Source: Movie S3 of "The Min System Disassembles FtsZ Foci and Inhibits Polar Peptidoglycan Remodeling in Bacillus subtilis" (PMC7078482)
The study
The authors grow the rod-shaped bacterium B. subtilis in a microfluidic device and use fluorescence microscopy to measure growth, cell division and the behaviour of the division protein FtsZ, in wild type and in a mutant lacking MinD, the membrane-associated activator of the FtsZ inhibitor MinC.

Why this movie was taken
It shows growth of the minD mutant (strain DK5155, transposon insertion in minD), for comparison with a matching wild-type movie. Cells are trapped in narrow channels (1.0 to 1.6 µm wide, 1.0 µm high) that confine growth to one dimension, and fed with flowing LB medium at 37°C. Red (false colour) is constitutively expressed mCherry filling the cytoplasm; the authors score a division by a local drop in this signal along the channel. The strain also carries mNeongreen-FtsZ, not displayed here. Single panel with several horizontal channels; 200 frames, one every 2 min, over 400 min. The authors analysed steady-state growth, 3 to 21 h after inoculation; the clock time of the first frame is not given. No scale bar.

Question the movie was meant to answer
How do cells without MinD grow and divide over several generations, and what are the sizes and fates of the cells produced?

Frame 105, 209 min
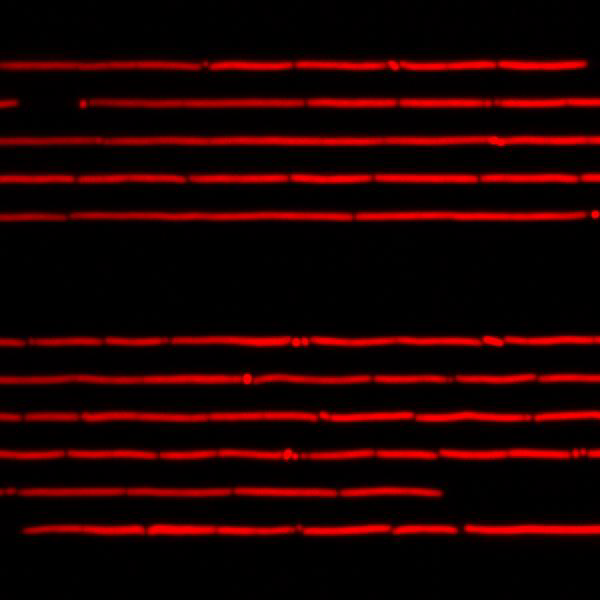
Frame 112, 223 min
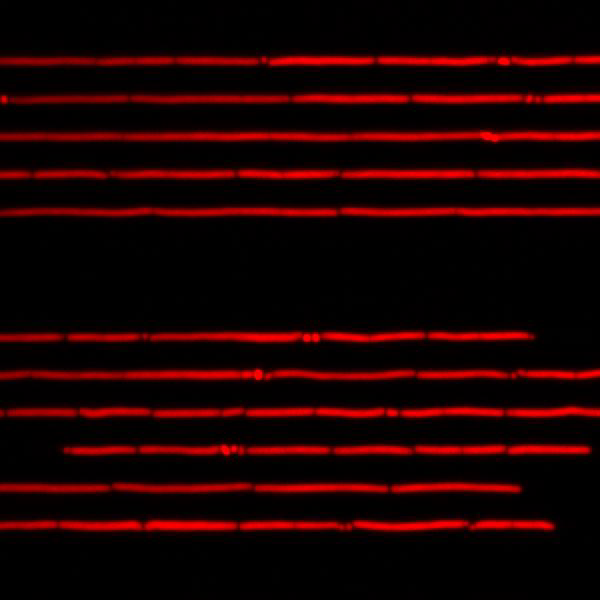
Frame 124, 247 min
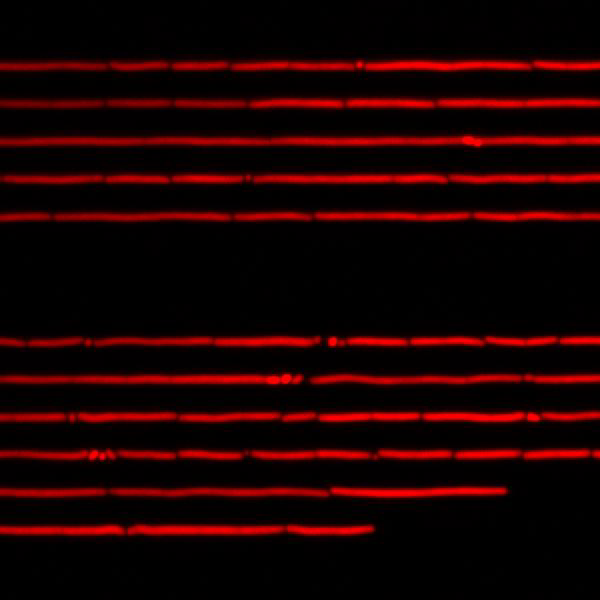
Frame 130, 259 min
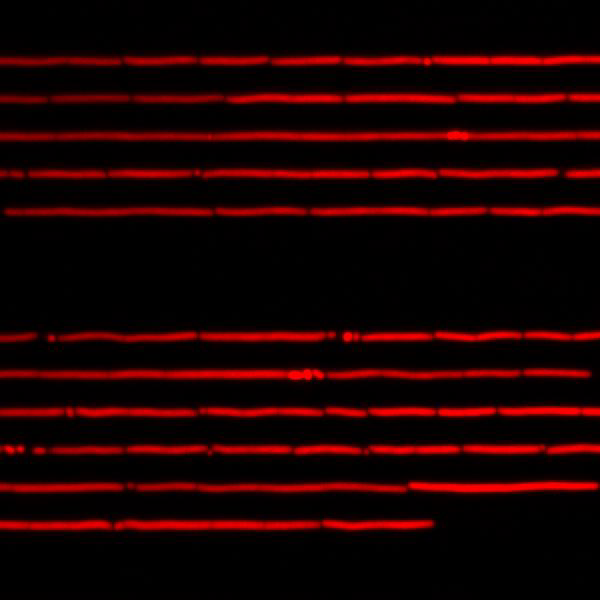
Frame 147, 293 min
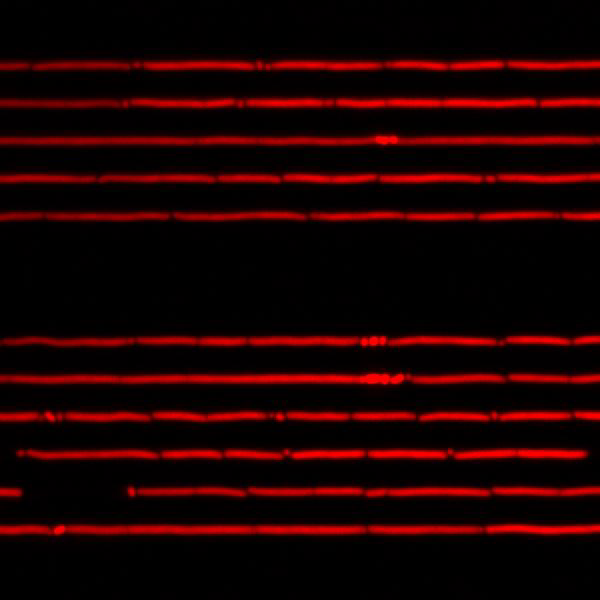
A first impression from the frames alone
A failing undivided rod and a lysing rod occur in the same file: possible DNA damage from misplaced septa. Frames: the end rod slows from near-normal elongation around 223-239 min to about half that rate by 259 min and never divides in view. Another rod in the same file shrinks, brightens and vanishes by 277 min. Knowledge: DNA damage in B. subtilis induces the division inhibitor YneA and can induce the lytic prophage PBSX. Inference: off-centre septa in a minD mutant might cut a chromosome, giving both blocked division and lysis. Two cells in one file could also share a local insult or a lineage.

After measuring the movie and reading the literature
Slowing and bursting rods occur in wild type too
In one channel of a Bacillus mutant that misplaces its divisions, one rod slowed and stopped dividing while a close relative burst, but in the matching wild-type field six rods vanished against one here, so DNA cut by a misplaced wall is not needed to explain it, although the real cause is untested.

Missing first: no SOS reporter, DNA marker or membrane-potential dye exists, so no cause can be tested. The test that could be run, frequency in wild type, went against the DNA-damage reading.

Both events are real, one cell each. The rod that becomes the end of the file doubles in about 38 min until frame 115; its elongation then falls two- to threefold by frame 129 while it brightens. No septum is seen until it washes out near frame 142, with its outer part out of view after frame 129. Further in, a rod grows to 131 px, shortens abruptly to 114 px with total mCherry unchanged, and is gone three frames later between fixed neighbours. It was not slow beforehand.

Movie S4 is the same field with FtsZ shown. The bursting rod held sharp rings until the frame before it shrank; they scattered within 2 min. The end rod lost focused FtsZ as it slowed, although its focus had also been low early on during normal growth. Dispersed FtsZ does not look like a YneA block, which leaves rings assembled.

The wild-type field, of similar occupied area, has six rods vanishing in place against one in minD. This shows no minD excess; it does not show a wild-type excess, since P is about 0.12, events cluster, minD cells are longer, and two losses in channel 4 are less certain. S6, a second minD field, shows no clear burst but was not inspected cell by cell.

Tracking FtsZ before all seven losses narrowed my reading. Scattering just before bursting occurs in two of seven, one per strain. Three of seven, all in one wild-type channel, brighten with weakly focused FtsZ; one of these grows with a doubling of about 124 min, like the minD end rod. Two of seven give no warning and keep their rings. Scattered FtsZ is therefore not a general sign of bursting.

The two minD rods are close cousins, so an inherited insult is not excluded, though the lineage between them grew. Clustering also occurs in wild type, so two failures in one file is not a minD signature.

The source figures covering these strains (Figs 1-6) and the passages read do not show or discuss dying cells. The nearest opened paper describes arrest and lysis in other mutants. Verdict: observation confirmed, DNA-damage interpretation not supported, cause unknown, interest low.

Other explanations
1. First reader's idea (septum cuts DNA, then YneA block and PBSX lysis): about 10%. For: the 2 rods share one multiply septating ancestor, so an inherited insult is possible and was not excluded; only 1 minD burst was seen, so minD-specific routes cannot be ruled out for this cell. Against: 6 wild-type losses versus 1 meets its own refutation condition; the end rod loses focused FtsZ (share 0.65-0.75 at frames 105-115, 0.44-0.56 at 117-129, inner neighbours 0.79-0.87), while YneA overexpression leaves rings assembled (shown under overexpression in a ctpA deletion). Counter-note: the end rod's share was also low (0.52-0.63) at frames 97-103 while it grew normally, so weak focus alone does not mark failure.

2. Light damage or local device stress (a form of the best explanation): about 35%. For: imaging every 2 min; 5 of 6 wild-type losses in two channels; the authors report adaptation to illumination. Against: touching neighbours grow normally.

3. Spontaneous prophage induction (a form of the best explanation): about 20%. Untested; two events had no warning and three were prolonged, so one single program is not evident.

4. Artefact: about 3% for the vanishing rod (neighbours fixed, FtsZ channel agrees). The end rod's final loss is washout. The two wild-type channel 4 losses are the least certain bursts; without them it is 4 against 1.

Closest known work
Nearest opened: PMC13729185 (passages read): non-growing B. subtilis subpopulations that eventually lyse. Same: arrest then lysis in a minority. Different: ytr mutants, shortened thin cells, growth transitions and cold; no FtsZ time course in the passages read.
PMC13396833 (passages read): YneA blocks septal wall synthesis without dispersing FtsZ rings; different from the end rod.
PMC7078482 (source, passages read): same cells; dying cells not described in what was read.
Not opened, abstracts only: PMC11841131 (SOS-activated prophages lyse hosts), PMC13749677 (energy state and lysis over the growth cycle). The link between loss of membrane potential and scattering of division proteins is recalled; a check did not return that paper.
What is left as new: FtsZ scattering 4-6 min before bursting in 2 of 7 losses. No literature search shows it is unreported.

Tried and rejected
Washout for the vanishing rod: rejected. Duplicate frames: none. S4 as a repeat of S3: rejected, same field. Wild-type channel 3 detector hits: rods slide, excluded by eye; right-edge channel 10 hits excluded as washout zone, not checked singly. The frame-189 loss was missed by the neighbour filter (probably an overall brightness jump) and kept by eye. FtsZ scattering as a general marker of bursting: rejected by the two channel 4 rods. A wild-type shortening from 118 to 85 px before the frame-155 loss: rejected, the tracked width includes the gap left by its neighbour. My earlier claim of near-constant length for the frame-189 rod was wrong; it grew slowly. Wild-type channel 1 bright undivided rod: near-normal elongation, not counted. S6: detector candidates (for example channel 1 frame 48, channel 12 frame 21) not inspected, so S6 gives no rate.

